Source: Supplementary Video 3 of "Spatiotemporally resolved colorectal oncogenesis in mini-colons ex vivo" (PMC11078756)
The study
The authors grow mouse colon epithelial cells as a tube in a laser-cut collagen/Matrigel channel inside a microfluidic device. The tube has a central, perfusable lumen and crypt-shaped side pockets. A doxycycline- and blue-light-controlled Cre switches on cancer mutations in a small number of cells, and the tissue is then followed live.

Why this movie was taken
It shows one mini-colon at a later stage, with filming 9 days after recombination. The main line carries conditional Apc, Kras and Trp53 alleles (AKP); the caption does not name the genotype, so AKP is likely but unconfirmed. The movie is a single greyscale view that appears to be bright-field, with no fluorescent marker visible in the frame supplied, so mutated and unmutated cells cannot be told apart by colour. It opens with a title card. The time-lapse covers 38 h, with a clock in hours at top left; the frame interval and scale are not given.

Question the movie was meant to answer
Does the shape or organisation of the mini-colon tissue change over these 38 h, and if so, where and how?

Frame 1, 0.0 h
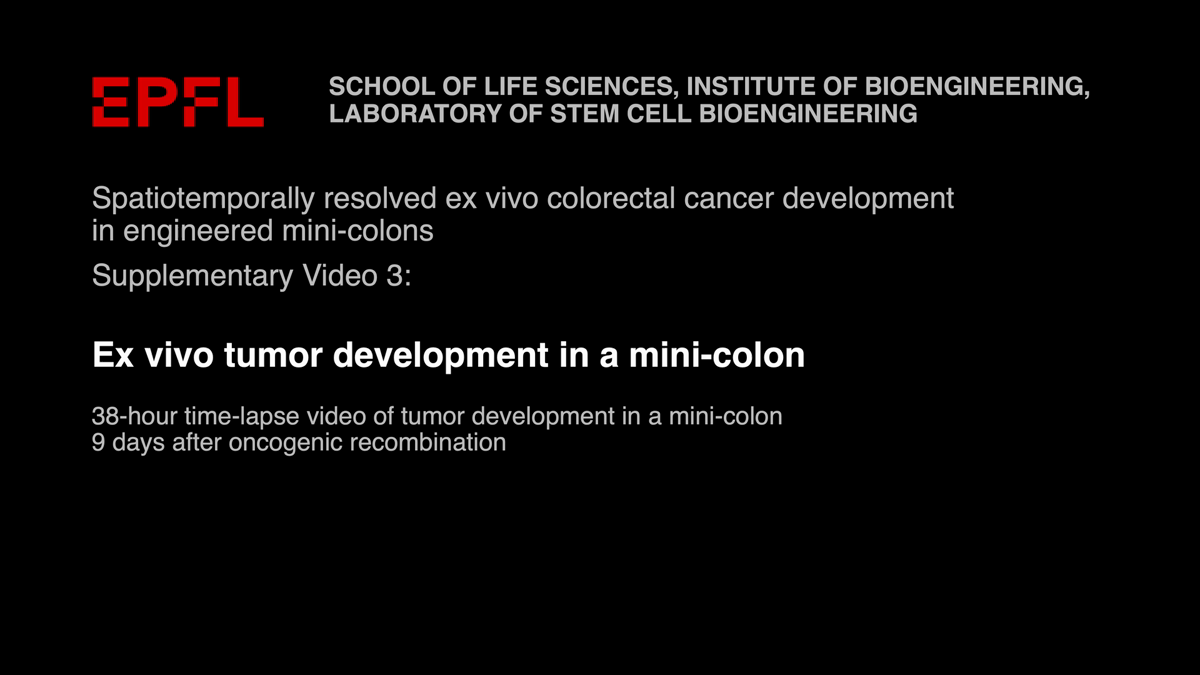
The mini-colon is a single-layered tube of mouse colon epithelium lining a channel in collagen/Matrigel, with crypt-shaped pockets opening into a central lumen. In healthy colon, stem cells at the crypt base divide under Wnt signalling, and their progeny differentiate as they move up toward the lumen, where old cells are shed. In this device the lumen can be perfused, so shed cells can be flushed out and the tube can hold a steady shape for a long time.

Light- and doxycycline-gated Cre has mutated a few cells in that layer. If the line is AKP, which is likely but unconfirmed, Apc loss would keep Wnt signalling on without its normal ligand, active Kras would drive growth signalling, and p53 loss would weaken arrest and death after damage. Such cells should keep dividing where neighbours differentiate, so they could pile up into the lumen, widen a crypt or push into the gel. The film asks which, if any, of these happens over 38 h.

The tissue itself is not yet visible: this title card states only that filming starts 9 days after recombination and calls the process tumour development. Mutant clones have therefore had days to expand, but whether a mass already exists must wait for the first tissue frame.

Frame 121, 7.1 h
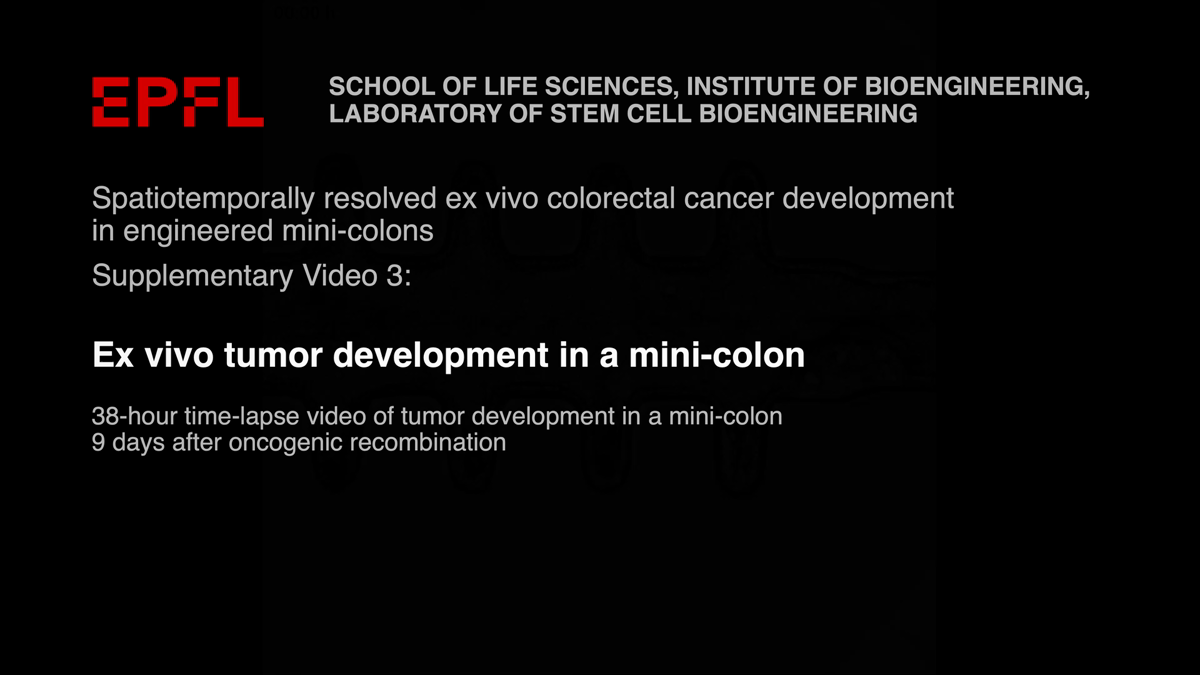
The mini-colon appears to have kept its basic plan 9 days after recombination: a faint outline of the tissue, fading in beneath the title card, shows a central tube with about four crypt-shaped pockets along each side, roughly in opposite pairs. The mutant cells have therefore not erased the crypt-lumen layout, although part of that order is imposed by the laser-cut gel, so it does not prove that the epithelium lining it is healthy.

The outline is too dim to show the thickness of the epithelium, whether the lumen is open, or whether any crypt already holds a mass. No change in the tissue can be read from this interval. The 7.1 h label counts frames, title card included, and the film's own clock is not yet legible, so these hours should not be taken as a period of tissue stability. The first clear tissue frame must serve as the baseline.

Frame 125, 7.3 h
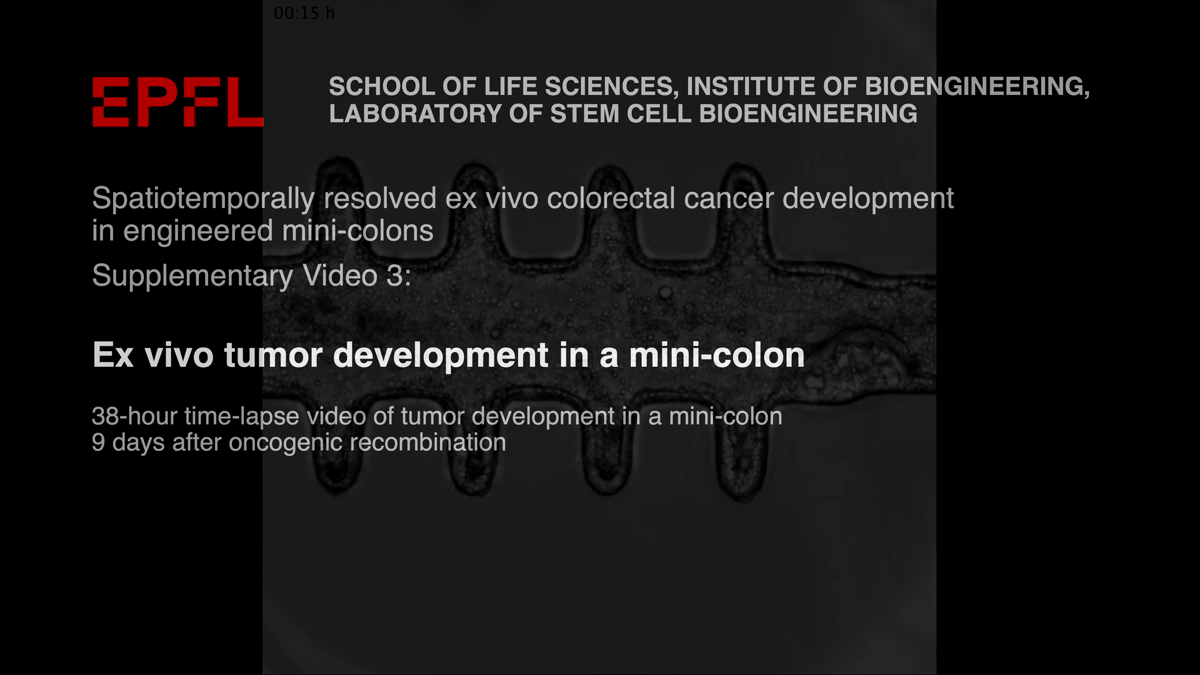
The mini-colon enters the film mostly as an orderly epithelial tube, but one stretch already departs from that plan. A continuous, thin epithelial border lines the central tube and all four pairs of crypts, which remain narrow and finger-shaped, so any mutant clones there have not visibly distorted the tissue. Beyond the last pair, where the tube narrows, a dome of tissue with rounded, vesicle-like compartments rises from one wall and takes up much of the lumen.

This is probably an early tumour, in which extra cells accumulate inward and enclose small cavities of their own. Without a marker, a fold or cyst of unmutated epithelium remains possible; sustained growth would favour a tumour. Dark material in some crypts and scattered round bodies over the tube may be shed cells or debris.

The film's clock reads only 00:15, so this is the baseline; the fade-in shows no real tissue change.

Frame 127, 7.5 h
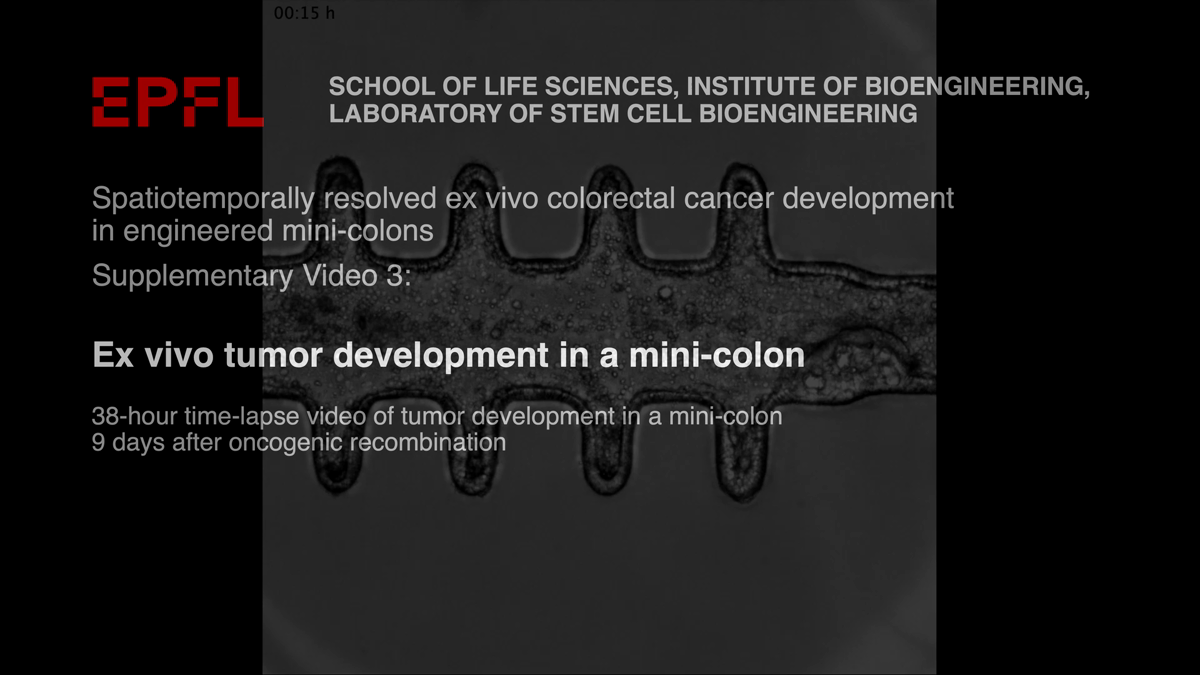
The mini-colon has not changed, because the film's clock still reads 00:15 and both frames show the same moment as the title card fades. No biological time has passed, so the steady crypts and dome say nothing yet about growth rate.

The clearer view does sharpen the baseline. The dome beyond the last crypt pair has a smooth, continuous border facing the lumen, while the gel-side wall beneath it bulges little. Any extra growth there has therefore gone mainly inward, with no visible invasion of the gel. The fluid-filled lumen probably resists expansion less than the collagen/Matrigel does, although a folded or cystic epithelium could look the same. Dark clumps lie in the central tube as well as in some crypts, and are probably shed cells or debris not yet flushed out.

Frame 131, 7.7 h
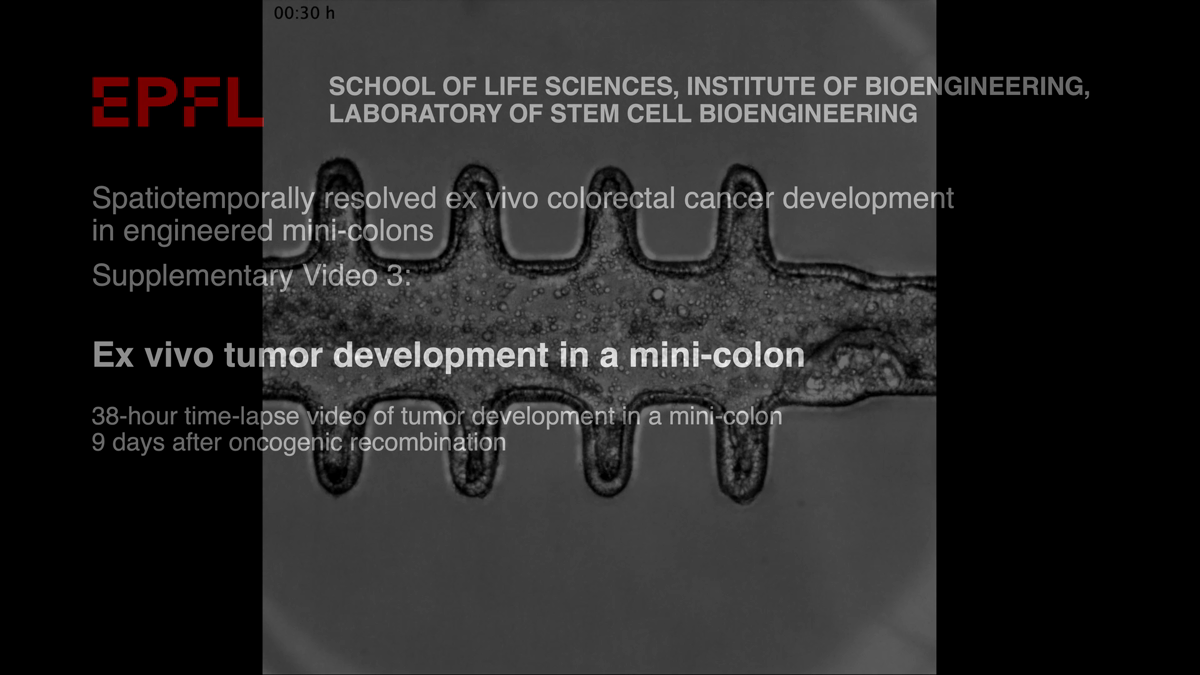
The epithelium holds its shape over the first real interval of the film, as the clock moves from 00:15 to 00:30. The walls, the four crypt pairs and the smooth inner edge of the dome all stay in place. Fifteen minutes is too short to test for tumour growth: cycling intestinal epithelial cells generally take half a day or more to divide, so even a fast-growing clone would add very little tissue. The steady dome does argue against a rapid contraction or collapse of a fluid-filled cyst in this window.

The lumen contents are less fixed. A large round body between the third and fourth crypt pairs shifts slightly along the tube while the neighbouring walls stay put, so it is probably loose in the lumen, such as a shed cell or small cyst carried by fluid, rather than part of the lining. One small step cannot separate flow from passive drift.

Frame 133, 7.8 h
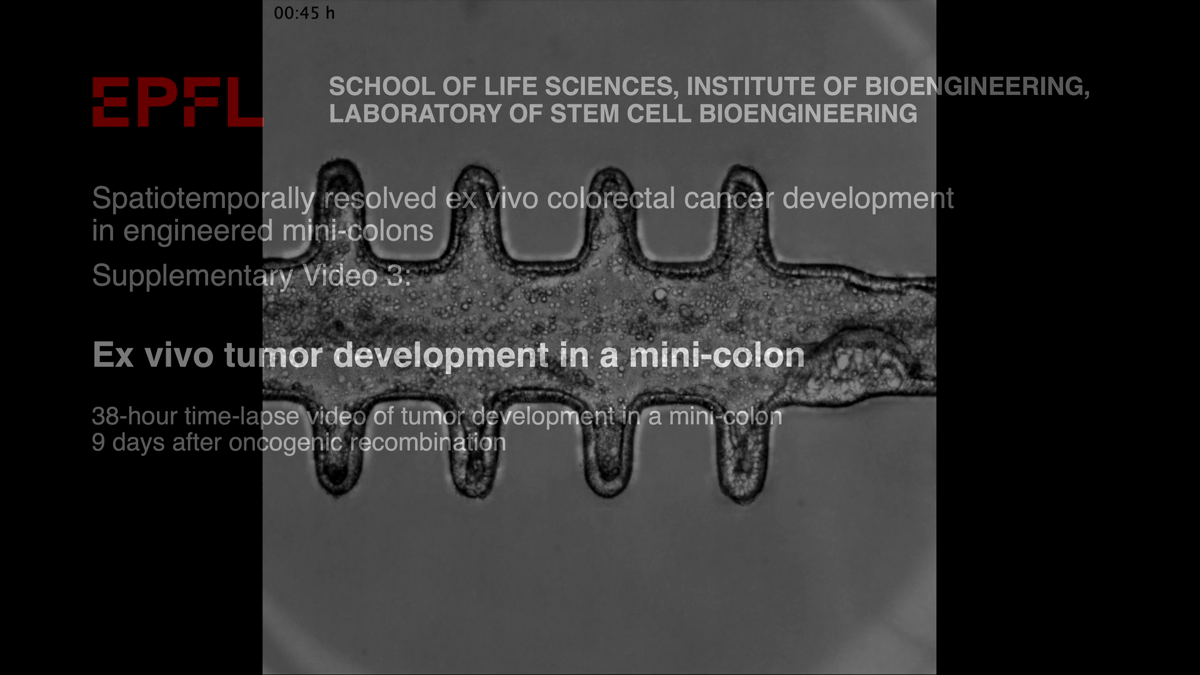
The dome makes its first small rise into the lumen as the film's clock moves from 00:30 to 00:45, while the crypt walls and the lining between them stay in place. Its free edge lifts by about 3% of the dome's height above the gel-side wall, and the wall itself does not bulge or break. Such a small step in 15 minutes could be fluid entering a cavity, cell spreading or a slight change of focus, and half an hour in total is still far too short to judge growth by division.

The compartments inside the dome look slightly different in contrast. Fluid or loose cells may be shifting within small cavities, but a slight change in focus could look the same, so this is not yet evidence of remodelling.

The large round body in the lumen is displaced very slightly toward the dome. That fits loose material drifting in the fluid, although the step is too small to establish flow.

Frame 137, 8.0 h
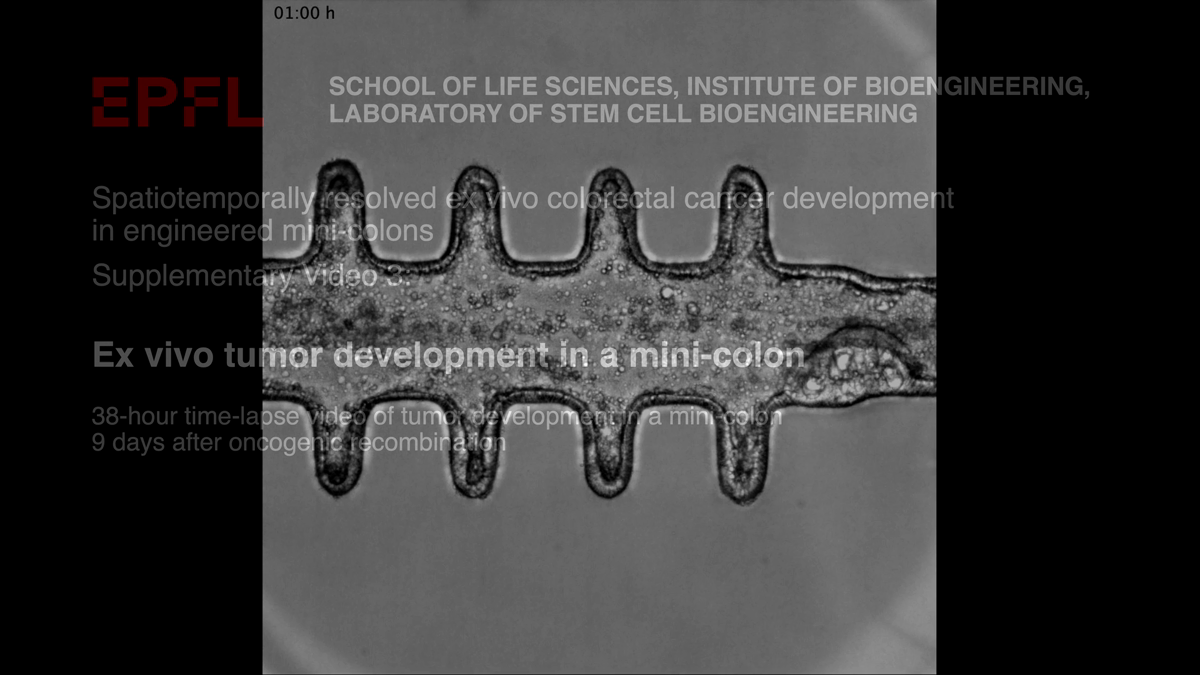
The dome keeps rising as the film's clock moves from 00:45 to 01:00: its free edge is now about 6% higher above the gel-side wall than at 00:30, and the lift continues that of the previous step. The crypts stay narrow, the lining between them remains continuous, and the gel-side wall is not breached. A repeated rise in one direction makes a chance focus shift less likely and inflation or spreading of the dome more likely. Division alone would hardly raise the whole border this fast.

The large round body in the lumen moves slightly toward the dome again, while the walls beside it stay fixed. Repeated movement in one direction makes slow transport by luminal fluid more likely than random drift, although one body cannot establish flow through the whole tube. The dome's rounded compartments stand out more sharply, but the fading title and a small focus change could explain this, so the cavities cannot be said to have swollen or rearranged.

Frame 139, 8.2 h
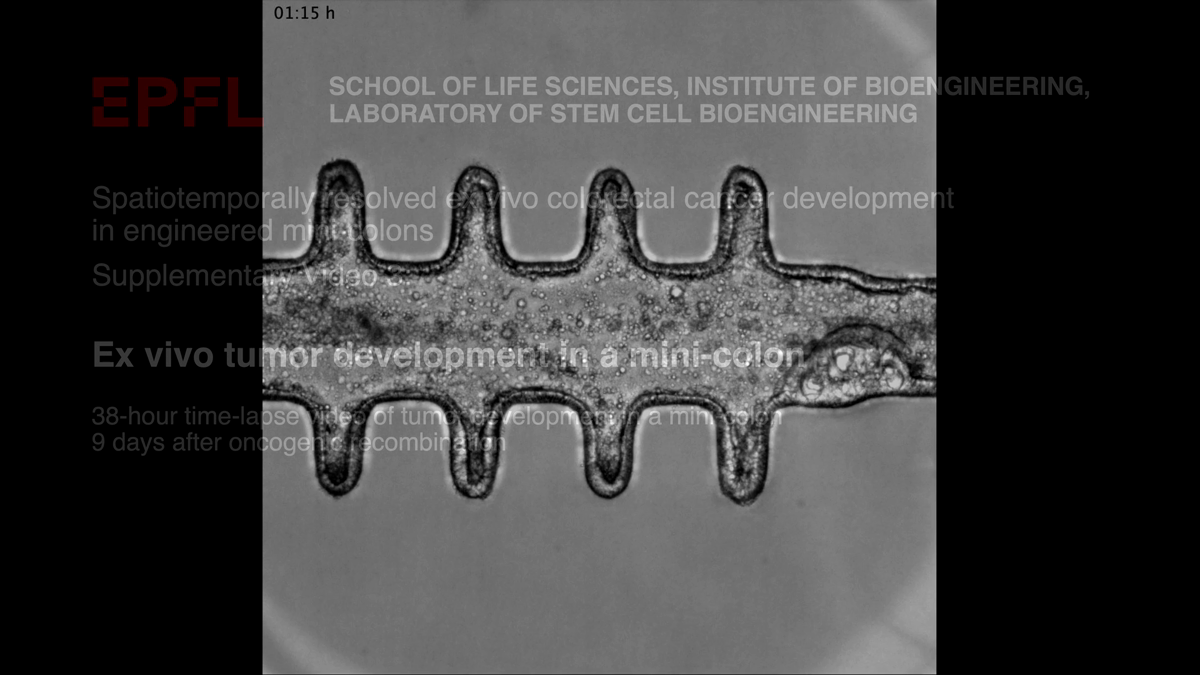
The dome rises a little further as the film's clock moves from 01:00 to 01:15, while loose material in the lumen keeps rearranging. Its free edge is now roughly 8% higher than at 00:30, a slow, one-way lift that fits gradual swelling of a closed structure better than a passing change of focus. The gel-side wall stays in place.

The large round body between the third and fourth crypt pairs again shifts toward the dome. Near the first pair, the dark clumps, probably shed cells or debris, change their arrangement, perhaps with a shift in the same direction. Slow fluid transport along the lumen is therefore still the best explanation for the round body, but the clumps cannot be matched confidently enough to show that the whole lumen is flowing.

The rounded compartments inside the dome look different again, with fewer standing out brightly. Loose cells or fluid may be moving within the cavities, or the focus may have shifted slightly, so internal contrast is a poorer measure of the dome's growth than its outer border.

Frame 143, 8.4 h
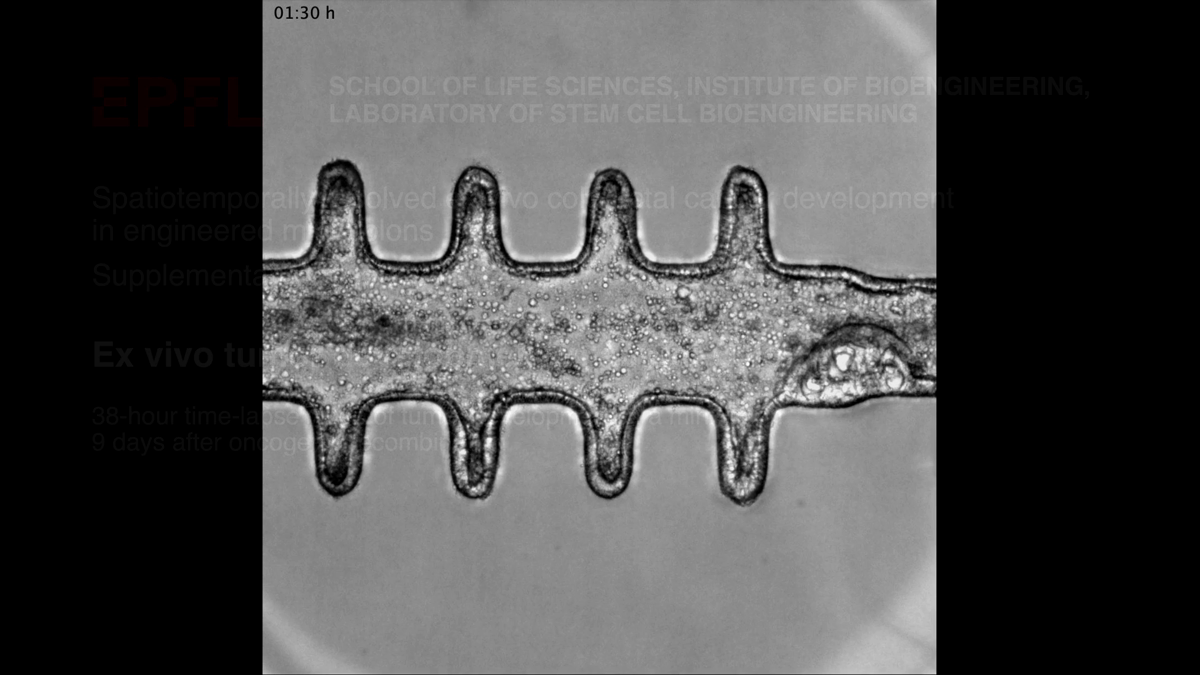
The dome continues its slow rise as the film's clock moves from 01:15 to 01:30, and its free edge now stands nearly a tenth higher than an hour earlier. Its base stays fixed, so it behaves as part of the wall, unlike the loose bodies drifting past. The rise is steady and the bright compartments keep nearly the same arrangement, so gentle swelling is more likely than internal rebuilding.

Material in the lumen continues to move along the tube. The large round body between the third and fourth crypt pairs shifts toward the dome again. A dark clump near the first pair, probably shed cells or debris, seems to move the same way and becomes more compact. If it is the same clump, transport reaches more than one part of the lumen, which strengthens the case for slow flow along the tube. Perfusion or a small pressure difference between its ends could drive this; the frames cannot tell which. The crypts remain narrow, and no breach of the gel-side wall is visible.

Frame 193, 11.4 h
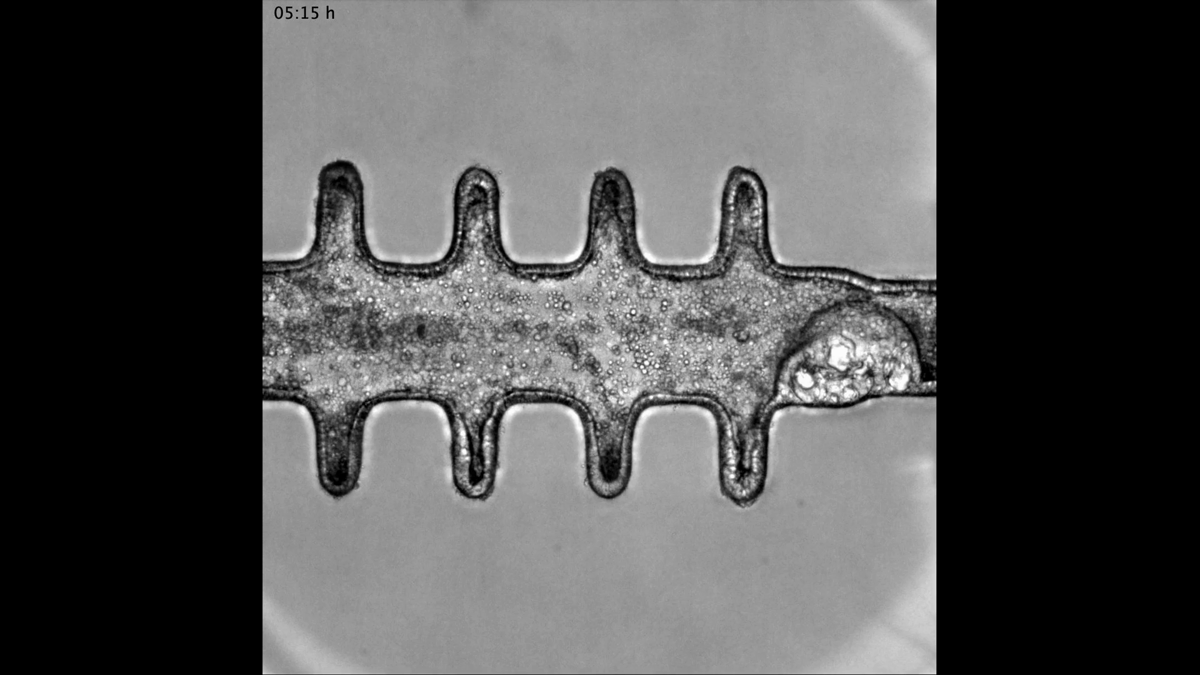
The dome's slow rise becomes an obvious change in tissue shape. Between 01:30 and 05:15 on the film's clock its free edge rises steadily by nearly 30% of its height, at about 8% per hour, until it nearly reaches the opposite wall, while its attached base widens only slightly. The gel-side wall does not visibly bulge or break.

Such rapid expansion is hard to explain by division alone. Fluid entering an enclosed cavity is probably contributing, because the bright compartments stay near the base while a greyer zone opens between them and the rising border. In human gut organoids, chloride secretion draws in water and swells the closed lumen (PMC5101536). Cell spreading or thickening could also contribute, so tumour growth is plausible but unproven.

Dark clumps drift toward the dome by about a quarter of the spacing between crypts, then stall at about 04:00, as the dome narrows the passage. All the crypts become about 5% thinner and the tube slightly narrower, perhaps because luminal pressure is falling; lower outside pressure would also let the dome expand.

